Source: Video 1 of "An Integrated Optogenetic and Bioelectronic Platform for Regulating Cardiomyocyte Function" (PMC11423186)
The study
The authors culture primary neonatal rat cardiomyocytes on chips carrying 32 recording electrodes. Using an adenovirus, they make the cells express bPAC, a blue-light-activated enzyme that produces cAMP, and record electrical activity with and without light.

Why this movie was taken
It is part of the basic description of cultures on the chips, at about 6-7 days in vitro. It is cited where bPAC-transduced cells are compared with non-transduced and GFP-transduced ones, so the cells are probably bPAC-transduced; the caption does not confirm this, nor whether stimulating light was on. Single greyscale panel, apparently plain light microscopy with no fluorescent marker shown. The chip has gold recording pads 30 µm across, coated with platinum black (dark spots), at a 200 µm pitch, with metal interconnects (bright strips) on silicon/silicon oxide. The cells are plated over this surface as a monolayer. Frame interval and scale bar are not given.

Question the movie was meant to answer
Do the cells on the chip show any movement, and if so, what is its pattern in time and across the field?

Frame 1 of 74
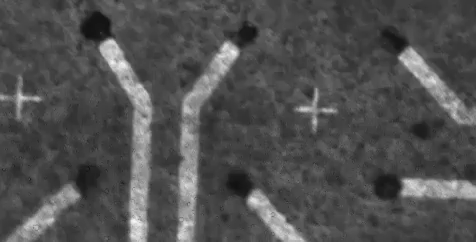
Neonatal rat cardiomyocytes form a living sheet over the recording chip, and the question is whether that sheet is beating. In such cultures, some cells depolarise spontaneously, and gap junctions pass the action potential to their neighbours. Calcium entering through L-type channels then releases more from the sarcoplasmic reticulum, and the myofilaments shorten. The electrodes sense the electrical step; this movie can show only the mechanical one. If the cells carry bPAC, as is probable, blue light would raise cAMP, and protein kinase A together with cAMP-sensitive pacemaker channels would be expected to speed the rhythm. Nothing here shows whether light is on.

At this moment the layer appears nearly continuous: fine mottling from cell bodies and their edges runs over the silicon and across the metal interconnects, with no obvious bare gaps. Individual borders, nuclei and sarcomeres are not resolved, so I cannot tell myocytes from any fibroblasts among them. One still also cannot distinguish relaxed from contracted cells. The fixed pads and crosses provide references for tissue motion. Because conduction in comparable monolayers is typically tenths of a metre per second, excitation should cross this field, roughly 0.6 mm wide, within milliseconds, so a coupled sheet should twitch almost together.

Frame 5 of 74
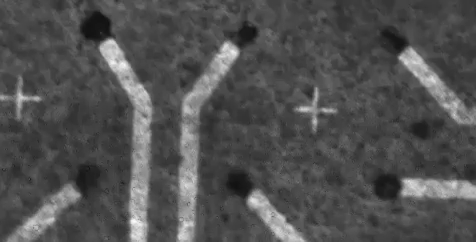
The sheet rests through frames 1 to 4 and starts to move in frame 5. The cell layer between the left-hand cross and the left interconnect shifts by about a micrometre toward the upper end of that interconnect. The layer beyond the upper pad of the right interconnect shifts by a similar amount with the opposite sideways component, so the two regions approach the central part of the sheet. The crosses and pads barely move, and opposed shifts cannot come from a moving stage.

This is probably the start of a contraction: calcium has risen in coupled myocytes, cross-bridges are cycling, and the cells pull on their neighbours against their attachment to the rigid chip. The layer just above the lower left pad has not moved yet, which could be a slightly later start there or an incompletely updated compressed frame. Recoil along the same path would confirm a beat. Without the frame interval I cannot give a speed.

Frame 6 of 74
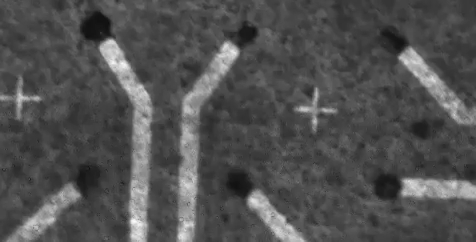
The sheet reaches its full displacement in frame 6, so this is very probably a contraction under way. The layer between the left-hand cross and the bent interconnect is now drawn some 1.5 µm toward the interconnect's upper end, and the part just above the lower left pad has joined it. On the other side, the layer beyond the right interconnect's upper pad is pulled back toward the centre, while the layer below the lower central pads moves the opposite way, away from the upper pads.

One patch pulling toward another, with the chip fixed beneath, is what shortening myocytes do in an attached sheet: the stronger or better-aligned groups draw in their neighbours, which are stretched in return. The excursion is small, probably because adhesion to the stiff surface holds the cells nearly isometric. All the moving regions reach full displacement by this frame, which fits electrical coupling through gap junctions, although mechanical pull can also carry movement from cell to cell.

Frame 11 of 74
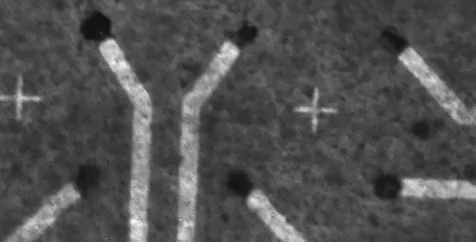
The sheet holds its contraction through frame 10 and recoils in frame 11. The layer by the left-hand cross and the layer beyond the right interconnect both return almost to their starting positions within about one frame, along the paths they came by. Displacement and reversal in several regions together make this a beat.

The myocytes are now relaxing: SERCA and the sodium-calcium exchanger are probably lowering cytosolic calcium, so cross-bridges detach and the stretched neighbours and adhesions pull the cells back. The dark spot lying alone near the right-hand interconnect has been carried with the layer and is only about half way back, so it is probably attached to the cells rather than to the chip. The displaced state lasted about six frames. I take it as the contracted one, but which of the two positions is contracted still needs the shape of later beats.

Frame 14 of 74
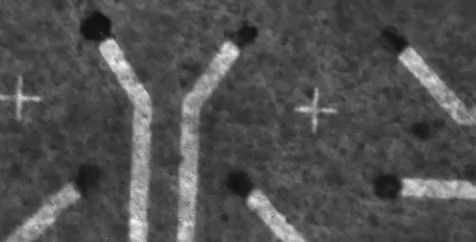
The sheet completes its relaxation in frame 12 and stays at rest through frame 14. The layer beside the left-hand cross, beyond the right interconnect and around the isolated dark spot is back to within a fraction of a micrometre of where it began, and nothing is pulled in any direction.

This is diastole after a beat. Calcium is probably low and troponin-tropomyosin is blocking most cross-bridges, while pacemaking cells drift toward threshold. The near-complete return shows that the twitch deformed the layer elastically and left no obvious lasting displacement. A single beat gives no rhythm yet, and bPAC or cAMP cannot be judged from it.

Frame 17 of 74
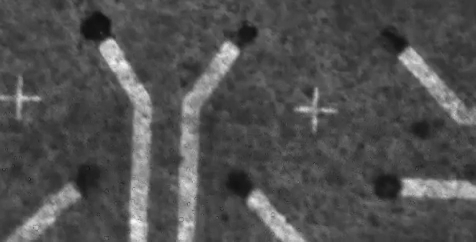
The sheet rests until frame 16 and contracts again in frame 17. The layer between the left-hand cross and the left interconnect moves by over a micrometre toward the interconnect's upper end, the layer beyond the right interconnect is drawn the other way toward the centre, and the layer below the lower central pads moves away from the upper pads. These are the same directions as in the first beat.

This is a second twitch, beginning about twelve frames after the first. The repeated pattern suggests that fixed mechanical features set the direction of pull, such as how the myofibrils run and where the cells grip the chip. All moving regions start within about one frame of each other, as expected if one action potential sweeps a coupled sheet: in control rat monolayers conduction is about 13 cm/s (PMC5644204), so crossing this field would take roughly 5 ms.

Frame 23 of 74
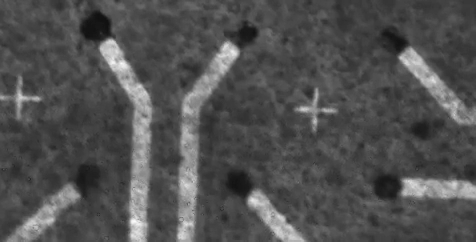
The sheet stays contracted from frame 18 to 21, is about half way back in frame 22, and has nearly relaxed by frame 23. The layer beside the left-hand cross slides back from the interconnect while the layer beyond the right interconnect moves out from the centre, and the texture over the metal at the left-hand bend shifts with them, so part of it belongs to cells lying on the strip.

The second beat therefore repeats the first in both direction and duration, with about six frames displaced. Relaxation is spread over two frames, whereas this contraction was nearly complete in one. That asymmetry is typical of a twitch, because calcium is released quickly but must be pumped back by SERCA and the exchanger. It supports reading the displaced state as the contracted one.

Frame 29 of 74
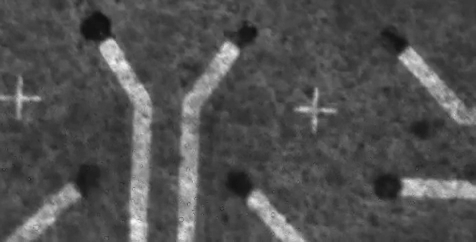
The sheet rests from about frame 24 to 28 and contracts for a third time in frame 29. The layer by the left-hand cross is again drawn to the upper end of the left interconnect, and the layer beyond the right interconnect is drawn toward it from the other side. Nearly all of the displacement is present within one frame.

The third onset comes twelve frames after the second, matching the first interval, so the culture has a regular rhythm. One pacemaking site probably drives the whole field, with its action potential reaching every region too fast for these frames to separate. The rate in beats per minute cannot be read without the frame interval. Confluent neonatal rat cultures in one study beat at 129 per minute (PMC3440323); at that rate, frames would be about 40 ms apart.

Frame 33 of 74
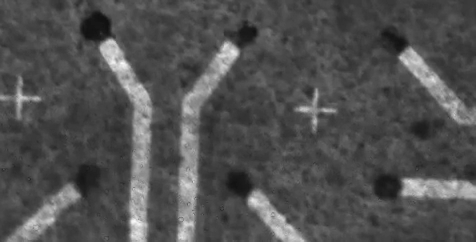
The sheet holds its third contraction through frame 32 and is part way through relaxing in frame 33. The layer beside the left-hand cross and the layer beyond the right interconnect have each covered about half of their way back, and the isolated dark spot carried by the sheet a little less.

Calcium is probably falling as SERCA refills the sarcoplasmic reticulum, and cross-bridges are detaching. The moving regions begin to recoil together, so repolarisation appears coordinated as well as excitation, with no cluster twitching out of step. In contrast, the layer between the right-hand cross and the lower right pads moves by less than about 0.1 µm in these beats. That patch may hold fewer myocytes, or pulls from several sides may cancel there; compression could also hide a very small shift.

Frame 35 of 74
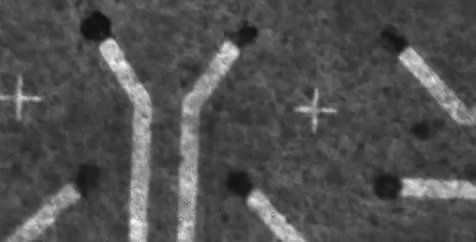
The sheet finishes relaxing from its third beat: the layer is about 30 per cent displaced in frame 34 and close to rest by frame 35. The layer beside the left-hand cross has returned, while the strip of sheet between the two interconnects lags slightly.

This return takes about three frames, slower than the earlier ones, while the contraction before it took one. Slow relaxation is what calcium reuptake by SERCA and extrusion by the sodium-calcium exchanger would produce, and it strengthens the reading of the displaced state as systole. The variation between beats is small and could be partly compression, so I would not infer a change in cAMP, which through phospholamban phosphorylation would be expected to speed relaxation rather than slow it.

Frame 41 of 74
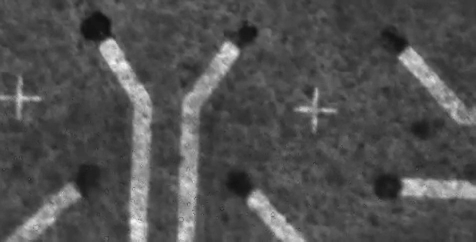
The sheet rests from frame 36 to 39, begins to shorten in frame 40 and is fully contracted, or nearly so, in frame 41. The layer beside the left-hand cross and above the lower left pad is drawn toward the left interconnect, and the layer beyond the right interconnect toward the centre.

This is the fourth beat, again twelve frames after the one before. Such steady spacing fits a stable pacemaking site whose diastolic depolarisation reaches threshold at even intervals. All moving regions start within about a frame, so the field still behaves as one coupled unit. The slight movement in frame 40 may be the foot of the twitch, caught between rest and full shortening. The regularity says nothing about bPAC, because untreated cultures also beat rhythmically.

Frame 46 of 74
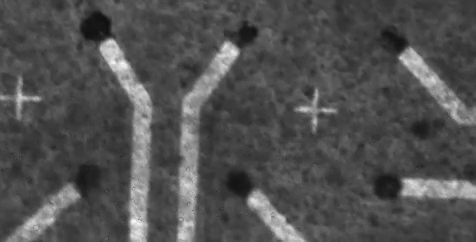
The sheet stays contracted through frame 45 and recoils in frame 46. The layer beside the left-hand cross slides back almost completely within that frame, and the layer beyond the right interconnect with it; the isolated dark spot is still mostly displaced.

The late return of the dark spot was also seen in the first beat. It could mean that the cells under it relax later, or that a thick clump is dragged back more slowly by its neighbours; an incompletely refreshed compressed frame is also possible. Elsewhere relaxation is coordinated, as if calcium is falling across the whole coupled layer. The beat lasted between five and six frames, like those before it, so neither its length nor its size is changing much.

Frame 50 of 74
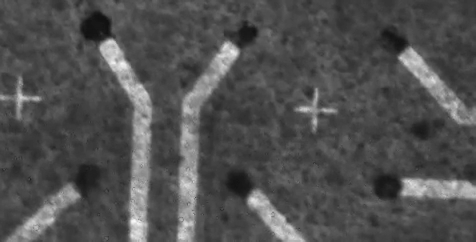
The sheet settles by frame 47 and rests through frame 50. The isolated dark spot has come back too, and the layer on both sides of the interconnects stays within about 0.2 µm of its resting position, with no small cluster twitching on its own.

This is diastole between beats. Calcium is probably low and the pacemaking cells are depolarising toward the next threshold. Uncoupled myocytes with their own pacemakers would be expected to move at odd moments here, so the shared quiet supports good electrical coupling across the moving regions. The layer also returns to nearly the same place after every beat, which fits intact adhesion to the chip.

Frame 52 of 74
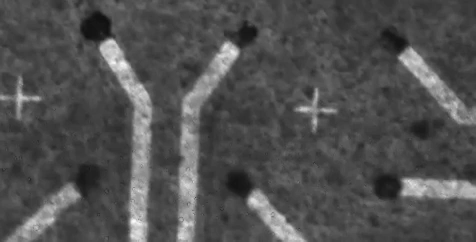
The sheet begins its fifth contraction: it moves very slightly in frame 51 and reaches about half its usual displacement in frame 52. The layer between the left-hand cross and the lower left pad is being drawn toward the left interconnect, which is why its mottling appears to rearrange, and the layer beyond the right interconnect moves toward the centre at the same time.

Calcium is probably rising and cross-bridges are forming across the sheet. The onset comes close to twelve frames after the last, so the rhythm holds. This rise looks more gradual than the nearly one-frame contractions before it, perhaps because the frames happened to sample the upstroke, or because compression blended neighbouring frames. A slower development of force is possible but not established by one beat.

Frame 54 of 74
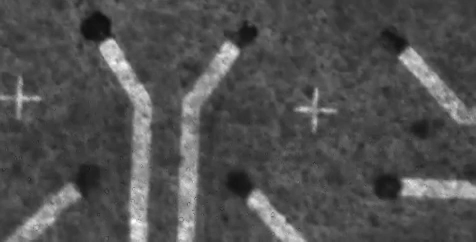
The sheet continues to shorten, reaching about three-quarters of its usual displacement in frame 53 and all of it in frame 54. The layer by the left-hand cross is now over a micrometre nearer the upper end of the left interconnect, and the layer beyond the right interconnect has moved in from the other side.

Frame 54 is therefore the peak of the fifth contraction and not its relaxation. As more cross-bridges attach, myocytes pull in their neighbours until internal force is balanced by adhesion to the stiff chip, which probably limits the excursion to the same one to two micrometres each time. The movement is shared by both sides of the field, so the beat spans the sheet, apart from the nearly motionless patch between the right-hand cross and the lower right pads.

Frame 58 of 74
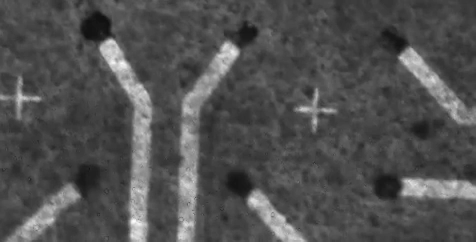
The sheet stays contracted from frame 54 to 57 and has largely recoiled in frame 58. The layer beside the left-hand cross is almost back at its resting place, while the layer above the lower left pad and around the isolated dark spot keeps a quarter to a third of its displacement.

The steady pattern between frames 54 and 57 is sustained systole, with calcium still high enough to keep cross-bridges attached. Relaxation then follows as SERCA and the sodium-calcium exchanger clear it. The displaced phase again lasted nearly six frames, about half of the twelve-frame cycle. A twitch that fills half the cycle leaves a short diastole, which is expected when a culture beats quickly relative to the length of its contractions.

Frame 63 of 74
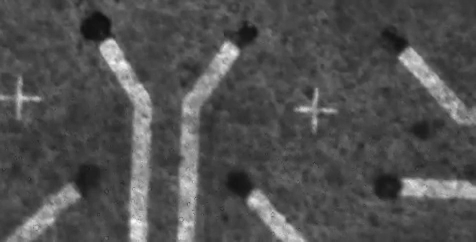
The sheet completes its relaxation by about frame 60 and rests through frame 63. The last part of the return is slow: the layer beyond the right interconnect and around the isolated dark spot creeps back over two frames after the main recoil. From then on nothing is pulled in any direction, and the faint edge above the lower right pad keeps its place, as it has through every beat.

The tail probably reflects the slow final phase of calcium removal, together with elastic recoil of stretched cells. The sheet is now in diastole, with a pacemaking cell approaching threshold. On the twelve-frame rhythm so far, the next contraction should come soon; a clear delay would mean that the interval between beats varies.

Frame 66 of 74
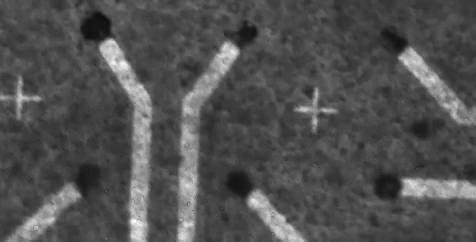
The sheet contracts for the sixth time in frame 66. In frames 64 and 65 only the layer beyond the right interconnect has moved noticeably, by about a third of its usual shift; in frame 66 all moving regions are fully displaced, with the layer by the left-hand cross drawn to the left interconnect's upper end as before.

The onset comes about thirteen frames after the fifth, the longest of the intervals, which have otherwise been close to twelve. This is modest beat-to-beat variation, as spontaneously beating cultures show. The earlier small shift on the right could mean that excitation enters from that side, but conduction at the usual speed would cross this field in about 5 ms, probably too fast to see, and no other beat clearly shows that order. I would not claim a direction of spread.

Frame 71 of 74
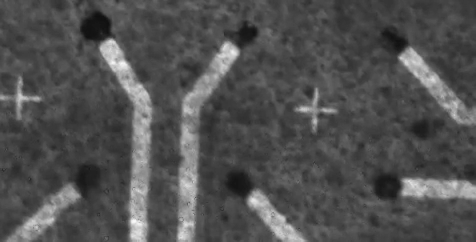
The sheet holds its sixth contraction through frame 70 and recoils in frame 71. The layer beside the left-hand cross is about 80 per cent of the way back in that frame; the layer beyond the right-hand cross is half way back, and the isolated dark spot still near full displacement.

The plateau of about five frames matches the earlier beats, and the relaxation closes the cycle: calcium is probably being returned to the sarcoplasmic reticulum and cross-bridges are detaching. The dark spot again returns last, as in the first and fourth beats. This repeat makes a random compression error less likely, though it does not exclude one, and it may mark cells that relax late or a clump that is dragged back by its neighbours.

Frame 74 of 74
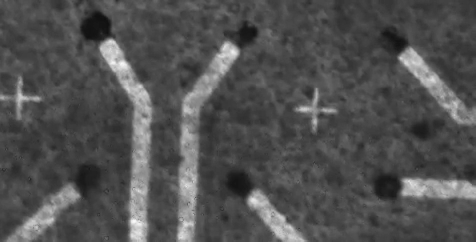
The sheet finishes its sixth relaxation around frame 72 and ends the movie at rest, with the isolated dark spot and the layer beside both crosses close to their starting positions.

Across the movie the coupled myocytes have beaten six times, with onsets about twelve frames apart on average (11.6 to 13.4) and contraction filling nearly half of each cycle. Each beat moves the layer by roughly one to two micrometres in the most active regions, in the same directions, and then reverses. The regions move within about one frame of each other, so I find one shared rhythm and no independent clusters, with little movement between the right-hand cross and the lower right pads.

The rate in beats per minute and the speed of conduction cannot be given without the frame interval. The rhythm itself does not show whether bPAC was active; that needs a comparison of rates with and without light.

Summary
Neonatal rat cardiomyocytes form a continuous, rhythmically beating sheet over the chip. A pacemaking site probably depolarises, gap junctions pass the action potential on, calcium rises and myofilaments shorten; SERCA and the sodium-calcium exchanger then restore relaxation. The electrodes sense the electrical step, while this movie shows the mechanical one.

The sheet contracts six times, beginning near frames 5, 17, 29, 41, 52 and 66, and relaxes near frames 11, 22, 33, 46, 58 and 71. Each contraction lasts about five to six frames, and most begin faster than they relax. The layer between the left-hand cross and the left interconnect is drawn toward that interconnect's upper end. The layer beyond the right interconnect's upper pad is drawn back toward the centre, and the layer below the lower central pads moves away from the upper pads. The most active patches move 1.3 to 1.9 µm and return to nearly the same place. Opposed, repeated and reversible shifts over almost motionless crosses and pads cannot be explained by stage drift or compression. The crosses and metal edges seem to shift by 0.1 to 0.3 µm in step, probably because moving cells lie over them.

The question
Yes, the cells move. In time, the pattern is a regular beat with onsets 11.6 to 13.4 frames apart, averaging 12.1. Across the field, it is one shared beat: the moving regions usually start and recoil within about a frame, in a fixed pattern of directions, and no cluster beats independently. The movement is uneven, strongest beside the left-hand cross and beyond the right interconnect, and below about 0.1 µm between the right-hand cross and the lower right pads.

The displaced phase is probably the contraction, because it generally begins faster than it ends and is usually the shorter phase, but the movie alone does not prove this. The frame interval is unknown, so there is no rate in beats per minute. If this culture beat at the 129 per minute reported for one set of confluent neonatal rat cultures (PMC3440323), frames would be about 40 ms apart. Conduction at the 13 cm/s of control monolayers (PMC5644204) would cross this field in about 5 ms, so no direction of spread can be established. Nothing here tests bPAC.

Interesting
First, neighbouring regions pull in different directions, yet each keeps its own direction from beat to beat. This could reflect the local direction of myofibrils and the places where the sheet is anchored; confidence is moderate. Staining the same field for alpha-actinin and vinculin, and comparing fibre direction with the displacement map, would test it.

Second, one patch hardly moves while its surroundings beat. It could hold more fibroblasts or weaker myocytes, or pulls from several sides could cancel there; confidence is low. Troponin and vimentin staining with calcium imaging would separate these: a calcium transient without movement would favour cancelled forces or weak contraction. Uncompressed video would show whether a smaller movement is hidden.

Third, the sheet's rhythm is steady, and if the cells carry bPAC it might already include some effect of the enzyme, because bPAC raises resting cAMP in some cells even in the dark (PMC8522238). Confidence is very low, since untreated cultures also beat regularly. Timed video and electrode recordings of GFP-transduced and bPAC-transduced sheets, in darkness and in light, would test it. Adding blebbistatin would show which part of the signal is mechanical, as it did not change mean beat rate in comparable cultures (PMC9541716).

